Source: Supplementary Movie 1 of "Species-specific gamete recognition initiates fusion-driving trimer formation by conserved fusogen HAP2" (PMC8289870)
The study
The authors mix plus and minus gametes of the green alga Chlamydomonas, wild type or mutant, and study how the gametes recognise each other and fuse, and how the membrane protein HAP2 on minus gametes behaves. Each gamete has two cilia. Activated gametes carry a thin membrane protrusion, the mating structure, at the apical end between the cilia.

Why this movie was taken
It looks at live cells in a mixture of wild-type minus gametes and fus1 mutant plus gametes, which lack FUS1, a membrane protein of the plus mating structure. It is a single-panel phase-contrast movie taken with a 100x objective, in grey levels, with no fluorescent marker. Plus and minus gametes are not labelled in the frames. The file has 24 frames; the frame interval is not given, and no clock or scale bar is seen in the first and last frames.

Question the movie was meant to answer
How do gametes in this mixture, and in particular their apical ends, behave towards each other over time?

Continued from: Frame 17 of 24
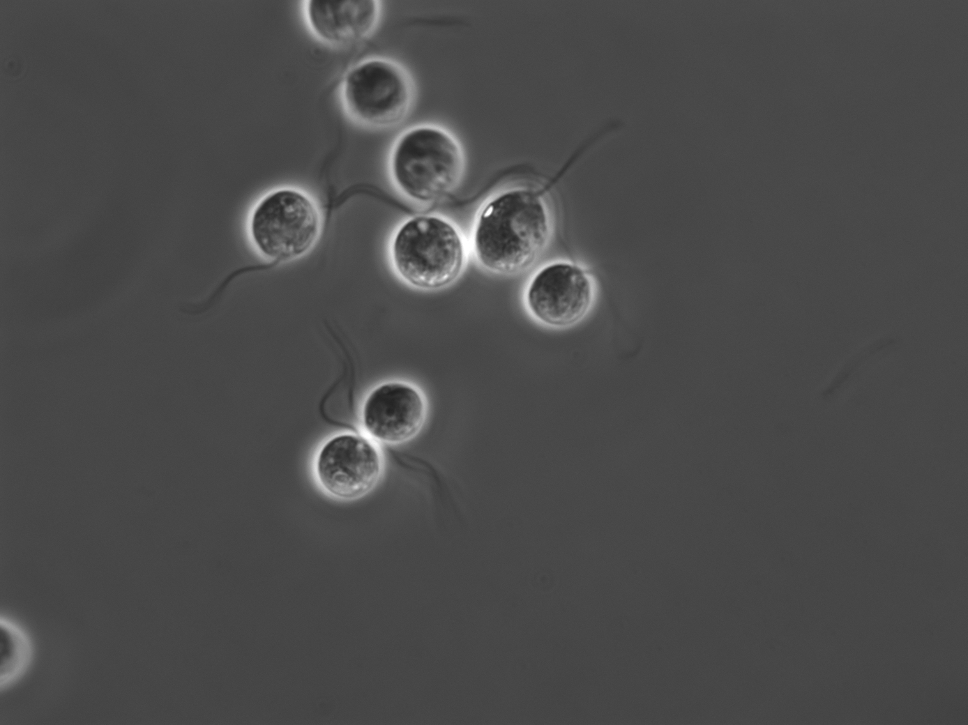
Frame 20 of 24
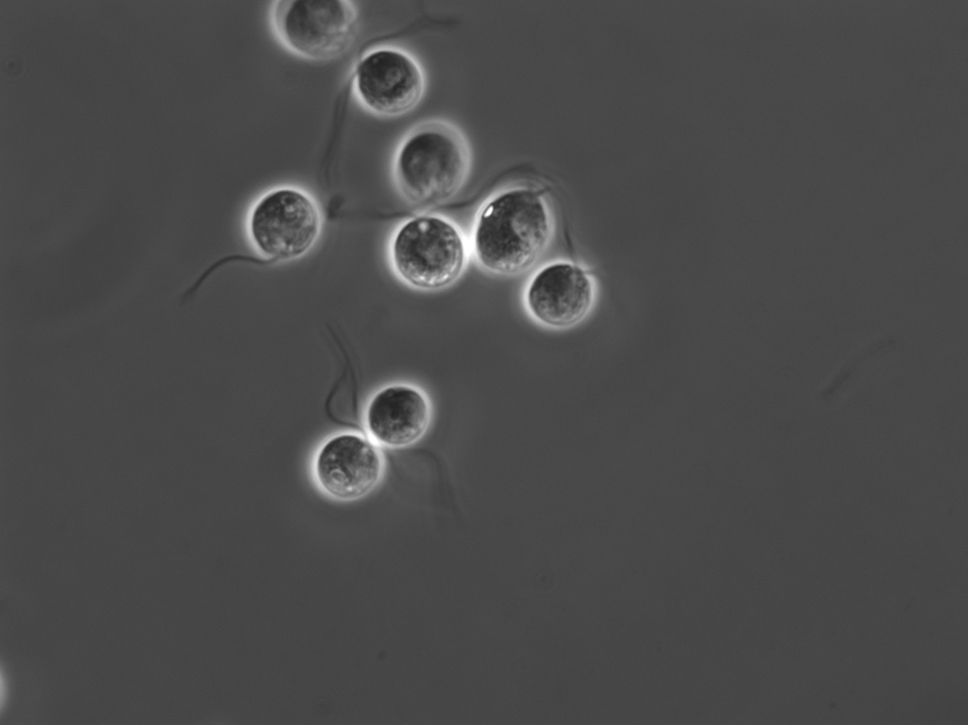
Ciliary adhesion still leashes the inner upper gamete to the central one. That gamete rolls and then tilts out of focus, but its apex stays toward the central cell. The shared bundle arches, sags and finally straightens, so the link probably takes up slack as the cilia bend, while both outlines persist.

The larger gamete swings its outward cilium down. The base still leaves its apex, but the shaft now lies along the line to the lowest gamete's apex, where it darkens the faint strand seen there before. It holds this position, so it probably adheres to the lowest gamete or its cilium, although a pause against the cell would look the same.

The crossing beside the leftmost gamete is less settled. A strand of uncertain owner first extends below it, then fades and leaves a dark spot, and the descending cilia of the outer pair now end just short of that spot. They have let go or left focus, so the case for stable adhesion there is weaker. The outermost gamete swings in toward its neighbour's apex and out again without joining. The separate pair remains unfused, but its second bundle now bows open near the bases while staying together farther out.

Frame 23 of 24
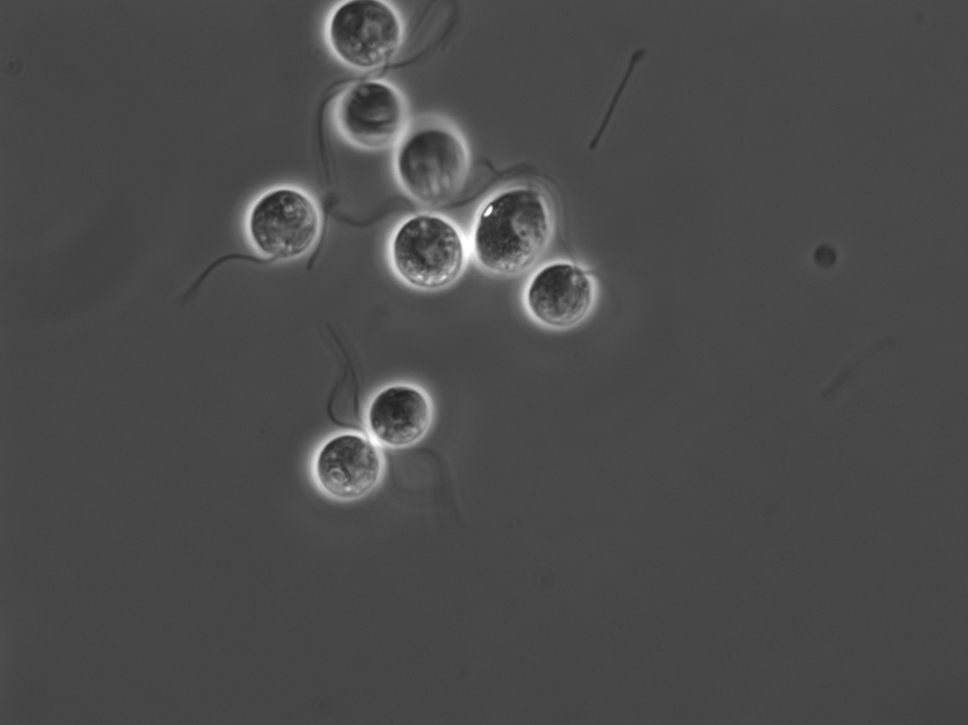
The larger gamete loses its outward cilium. The cilium first swings back up from the lowest gamete, still joined at its base and sharply bent there. It is then replaced by a straight free rod of matching length, about 1.1 times ten body radii short of two body diameters, whose near end lies just off the apex, and the ciliary base is no longer visible. The rod drifts away. This is most simply shedding of a whole cilium; from other work, Chlamydomonas severs its cilia at the base after calcium enters there (PMC5068960). What set it off here is not visible: stress and pulling during the swing are guesses. A faint strand still runs to the lowest gamete.

The outer pair swings back into the group without parting. The outermost gamete comes into focus with its ciliated side toward its neighbour, which crowds against the inner upper gamete again. That renewed contact is probably non-productive, because each touching cell has its ciliated end turned elsewhere. The pair's descending cilia sharpen but still end just short of the crossing beside the leftmost gamete, so adhesion there stays unproven. A strand reappears below the crossing as the shared bundle slackens into a sag. The inner upper gamete rolls and tilts but keeps its apex over the central cell, still unfused. The separate pair remains unfused.

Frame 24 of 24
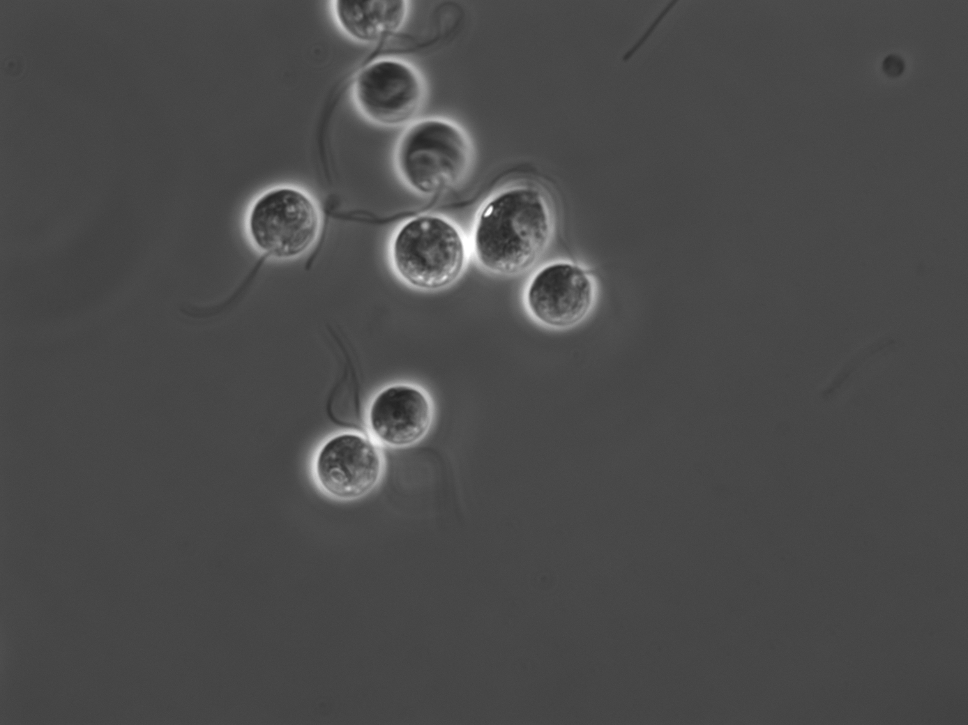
The gametes end the movie as they began, joined by their cilia but not at their apices. The inner upper gamete rolls its apex into focus, showing clear vacuoles and two ciliary bases. Its cilia diverge across the gap to the central cell, one into the shared bundle, where two strands briefly separate and rejoin, the other into the opposite bundle. No strand visibly ties the apices directly.

The outermost gamete and its neighbour move outward and slightly apart, with cilia still spanning them. Their descending cilia point to the crossing beside the leftmost gamete but end just short of it, so a link there remains uncertain.

The shed cilium and a round particle travel much farther in the same general direction, so flow probably pulls on the group and cilia resist it, though some cells may simply stick to the glass. The larger gamete shows no outward ciliary base, as expected if the whole cilium came off.

No pair fuses in these 24 frames. Adhering cilia with apices that repeatedly approach and part fit missing FUS1 adhesion, but proof needs a wild-type mixture and identified mating types.

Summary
Chlamydomonas gametes first hold partners by their cilia, which brings their apical ends close. From other work, FUS1 then lets the mating structures adhere before HAP2 drives membrane fusion; *fus1* gametes still agglutinate normally but their mating structures do not adhere (PMC8777248). Only frame numbers are available for timing.

In frame 1, seven of nine gametes form a loose group and two form a separate pair. Cilia soon behave as flexible tethers: by frame 5 they bend and bundle between cells that stay apart, and the leftmost gamete's second cilium, free in frame 1, has probably joined the bundle. The inner upper gamete repeatedly approaches the central gamete and retreats, their spacing changing by about half a body diameter; it backs off in frame 16, returns in frame 17 and still faces it, unfused, in frame 24. The outermost gamete and its neighbour swing and separate by varying amounts, while cilia keep linking them. Around frames 15 to 18 the descending cilia of this pair seem to meet the inner pair's shared bundle beside the leftmost gamete, but from frame 20 they end just short of it. The separate pair settles by frame 4 and then keeps almost constant spacing. Between frames 21 and 22 the larger gamete sheds a cilium. All nine original gametes keep distinct outlines.

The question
The movie answers this partly. Gametes stay joined by cilia, and their apical ends repeatedly come face to face and part without locking or fusing. The inner upper and central gametes show this best: frame 16 exposes diverging ciliary bases and no visible strand between apices, frame 17 shows the return, and frame 24 shows a gap again. The outer pair supports it in frames 14 to 17.

The separate pair is less decisive, because its halo hides whether apices adhere and its bodies do not part after frame 4. Mating types and mating structures are not visible, the duration is unknown, and there is no wild-type comparison. The behaviour fits loss of FUS1-dependent apical adhesion but does not prove that cause.

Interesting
Ciliary pairing persists from frame 1 to frame 24. In other fusion-defective mixtures, with *hap2* minus gametes, ciliary adhesion and signalling continue for hours, as lost agglutinin is replaced (PMC4362204). I am confident of persistence here, but the short, untimed movie cannot show its cause. Timed wild-type, *fus1* and *hap2* mixtures could test this.

Facing cilia diverge at their bases but run together farther out. In the inner pair this angle closes between frames 16 and 17 as the bodies approach, so adhesion might zip toward the bases and draw apices together. The separate pair argues against a simple version: its bundles bow open near the bases, one by frame 12 and the other by frame 20, while its spacing hardly changes. Active pulling remains a guess, since drift on slack cilia fits too. High-speed imaging without flow, with labelled agglutinins or ciliary-motor inhibition, could separate these.

The larger gamete's outward cilium folds down toward the lowest gamete in frames 18 to 20, swings back up in frame 21, and in frame 22 lies free beside the apex as a straight rod of the same length, with no base left on the cell. Shedding is therefore very likely, and its trigger is unknown. Acid or calcium stress, or tension from an adhering partner, could be compared by imaging labelled axonemes in mixed and unmixed gametes, with a severing-defective mutant as control.

